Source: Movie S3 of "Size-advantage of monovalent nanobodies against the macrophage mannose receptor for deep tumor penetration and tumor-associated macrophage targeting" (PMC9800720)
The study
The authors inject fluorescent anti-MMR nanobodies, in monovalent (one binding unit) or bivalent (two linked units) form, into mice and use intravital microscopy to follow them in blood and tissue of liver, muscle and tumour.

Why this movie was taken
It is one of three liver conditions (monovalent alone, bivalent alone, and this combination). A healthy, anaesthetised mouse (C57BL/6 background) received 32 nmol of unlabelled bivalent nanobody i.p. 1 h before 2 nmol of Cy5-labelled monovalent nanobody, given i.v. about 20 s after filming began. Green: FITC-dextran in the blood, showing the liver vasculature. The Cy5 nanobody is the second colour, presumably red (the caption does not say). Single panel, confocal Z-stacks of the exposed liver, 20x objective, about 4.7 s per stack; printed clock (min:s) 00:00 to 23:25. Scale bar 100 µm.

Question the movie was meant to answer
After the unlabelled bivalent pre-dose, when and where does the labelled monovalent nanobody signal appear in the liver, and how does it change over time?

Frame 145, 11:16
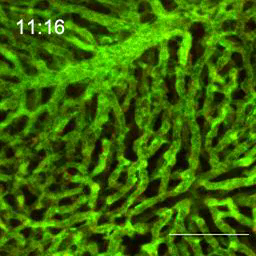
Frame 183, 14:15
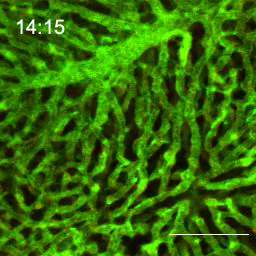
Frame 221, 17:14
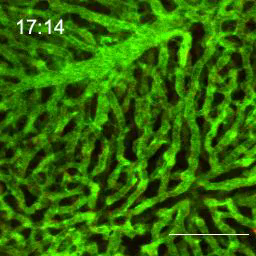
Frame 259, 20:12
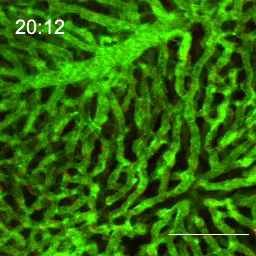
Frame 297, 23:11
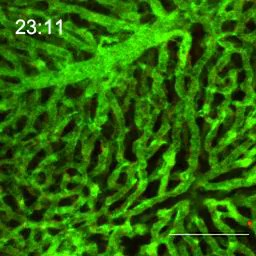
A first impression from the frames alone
The late Cy5 remnant in plasma may be mostly FITC spill-over, so the sinusoid-to-vein ratio of about 1.3 may understate what is retained. Before injection, the notes put the Cy5-channel copy of the dextran-filled vessels at about a sixth of dextran brightness. At the end, vein Cy5 is about 12% of its capped peak while the vein is strongly bright in dextran, and the blood looks much like the baseline mixture. If plasma Cy5 is already at the spill-over floor, the raw ratio has an unspecific denominator. True nanobody excess in the sinusoids over blood could then be several-fold larger, although its absolute amount would stay small. This bears on whether blockade is complete or leaves a small reservoir of free or recycling MMR. The late plateau could also be the spill-over floor rather than slow clearance.

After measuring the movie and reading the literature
Green leak-through inflates late red blood signal
In this one movie, about half of the faint red left in the liver vein at 23 minutes equals a green-linked floor already present before injection; the other half remains after subtraction and is still falling, so the sinusoids' relative excess is understated only modestly, not several-fold.

When unlabelled bivalent nanobody has already covered the mannose receptor in liver, the labelled monovalent form should wash through the sinusoids. Is the faint red left in blood nanobody at all? The decisive controls, a dextran-only movie and raw channels, do not exist here, so the floor's constancy over 23 minutes is assumed.

Before Cy5, red already follows green: R/G is 0.142 in the vein and 0.156 in sinusoids, and frames 1-3 predict frames 4-6 to within 2 AU. 'About a sixth' is right. The cause is mixed: re-encoding a pure-green copy gives slopes of 0.012-0.020, or 0.072 with mismatched colour matrices, so part may be video conversion rather than FITC light.

Subtraction does not empty the vein. In frames 271-300 red is 57.8, floor 28.8, remainder 29.0; 19 of 19 vein blocks exceed 1.5 times their own floor. A quadratic floor predicts 33.5. The remainder falls at 1.46 AU/min. 'Mostly spill-over' becomes 'about half', and the plateau is not the floor. That the remainder is plasma nanobody is inference; dark gaps also hold 11-12 AU.

The ratio of 1.3 exists only per unit dextran: 1.35 raw, 1.58 corrected, 1.82 with slope 0.165 and above 2 only for slopes of about 0.19 and more. Plain red is not higher in sinusoids (0.88 raw, about 1.03 corrected). Excess over blood stays at 10-11 AU; its share rises from 21% to 33%.

With registration, the late vein exceeds its floor in 3 of 3 liver movies, but a floor as large as half occurs in 1 of 3 (50%; 33% in S1, 21% in S2). The correction raises the ratio in all three. My unregistered S1 figures were inflated by drift and are withdrawn. Excess in unblocked S1 is 34-41 AU, so the blocked mouse keeps roughly a quarter, with one mouse each and possibly unequal display.

The parts of the paper read do not discuss intravital spill-over or separate veins from sinusoids. Fig 2B, unsubtracted, shows about 300 before injection and 800 at the end in 3 blocked mice. Fig 1A-B keep a small liver residue while Fig 1C shows almost none. Supplementary Figs 4 and 6 do not address the point. A 68Ga study with a blocked anti-MMR nanobody also found liver above blood (5.6 vs 1.8 %IA/g).

This is a modest correction to a small number. Unblocked or recycling receptor, non-specific uptake and tissue fluid remain untested.

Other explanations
(1) Vein fully at floor, excess several-fold, plateau equals floor: about 5%. Against: 19/19 blocks; decline continues. For: a floor that drifted to twice its slope (0.287) would do it, and no control excludes drift; the corrected ratio grows steeply once the slope passes 0.2.
(2) Floor is wholly codec/colour conversion: about 15%. For: mismatch simulation gives under half the slope. Against: no simulation reached 0.165. Fig 2B's nonzero baseline fits bleed-through or offset equally, so it does not decide.
(3) Vein remainder is largely tissue background or out-of-focus sinusoid in the summed stack: about 30% as a major part. For: dark gaps also hold 11-12 AU corrected, which if subtracted leaves about 17 AU in the vein. That mask is blurred by neighbours.
(4) Sinusoid excess is incomplete block, recycling MMR, non-specific uptake or dye in the space of Disse: not separable here.

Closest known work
PMC9800720 (source, opened): same data, residual level and baseline plotted; no vein/sinusoid split or spill-over correction.
PMC6340911 (nearest other paper, opened): 68Ga anti-MMR nanobody with 100-fold unlabelled excess left 5.6 %IA/g in liver against 1.8 in blood (15.8 and 1.4 unblocked) at 1 h. Same: residual liver signal above blood after block. Differs: monovalent co-injected blocker, radioactivity, no microscopy. What is left as new is only the size of the colour correction in these movies.
PMC8129071 (search listing only, not opened): spill-over coefficients from single-colour controls are standard in flow cytometry.
PMC9138471 (search listing only, not opened): image subtraction against crosstalk in two-photon imaging.

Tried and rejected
Vein wholly at floor: rejected (19/19 blocks above). Several-fold understatement: not supported at measured slopes (1.35 to 1.58; 1.82 at 0.165). Plateau as floor: rejected, corrected vein still falling. Compression alone: not enough with matched matrices; a mismatch reaches under half.
Against my reading: the sinusoid's plain red is not above the vein (0.88 raw, about 1.03 corrected); floor share of a half holds in 1 of 3 liver movies; S1 block slopes range 0.123-0.578 and S2 0.119-0.408, so edges are poorly calibrated there; dark gaps hold red too; Fig 1C shows almost no retained signal after block.
Dropped: S1 dark-subtracted ratio (nonsensical), bi-exponential fits in S1 and S2 (unstable), wall-versus-lumen profile (same gradient exists early; chroma blur), unregistered S1/S2 ratios.

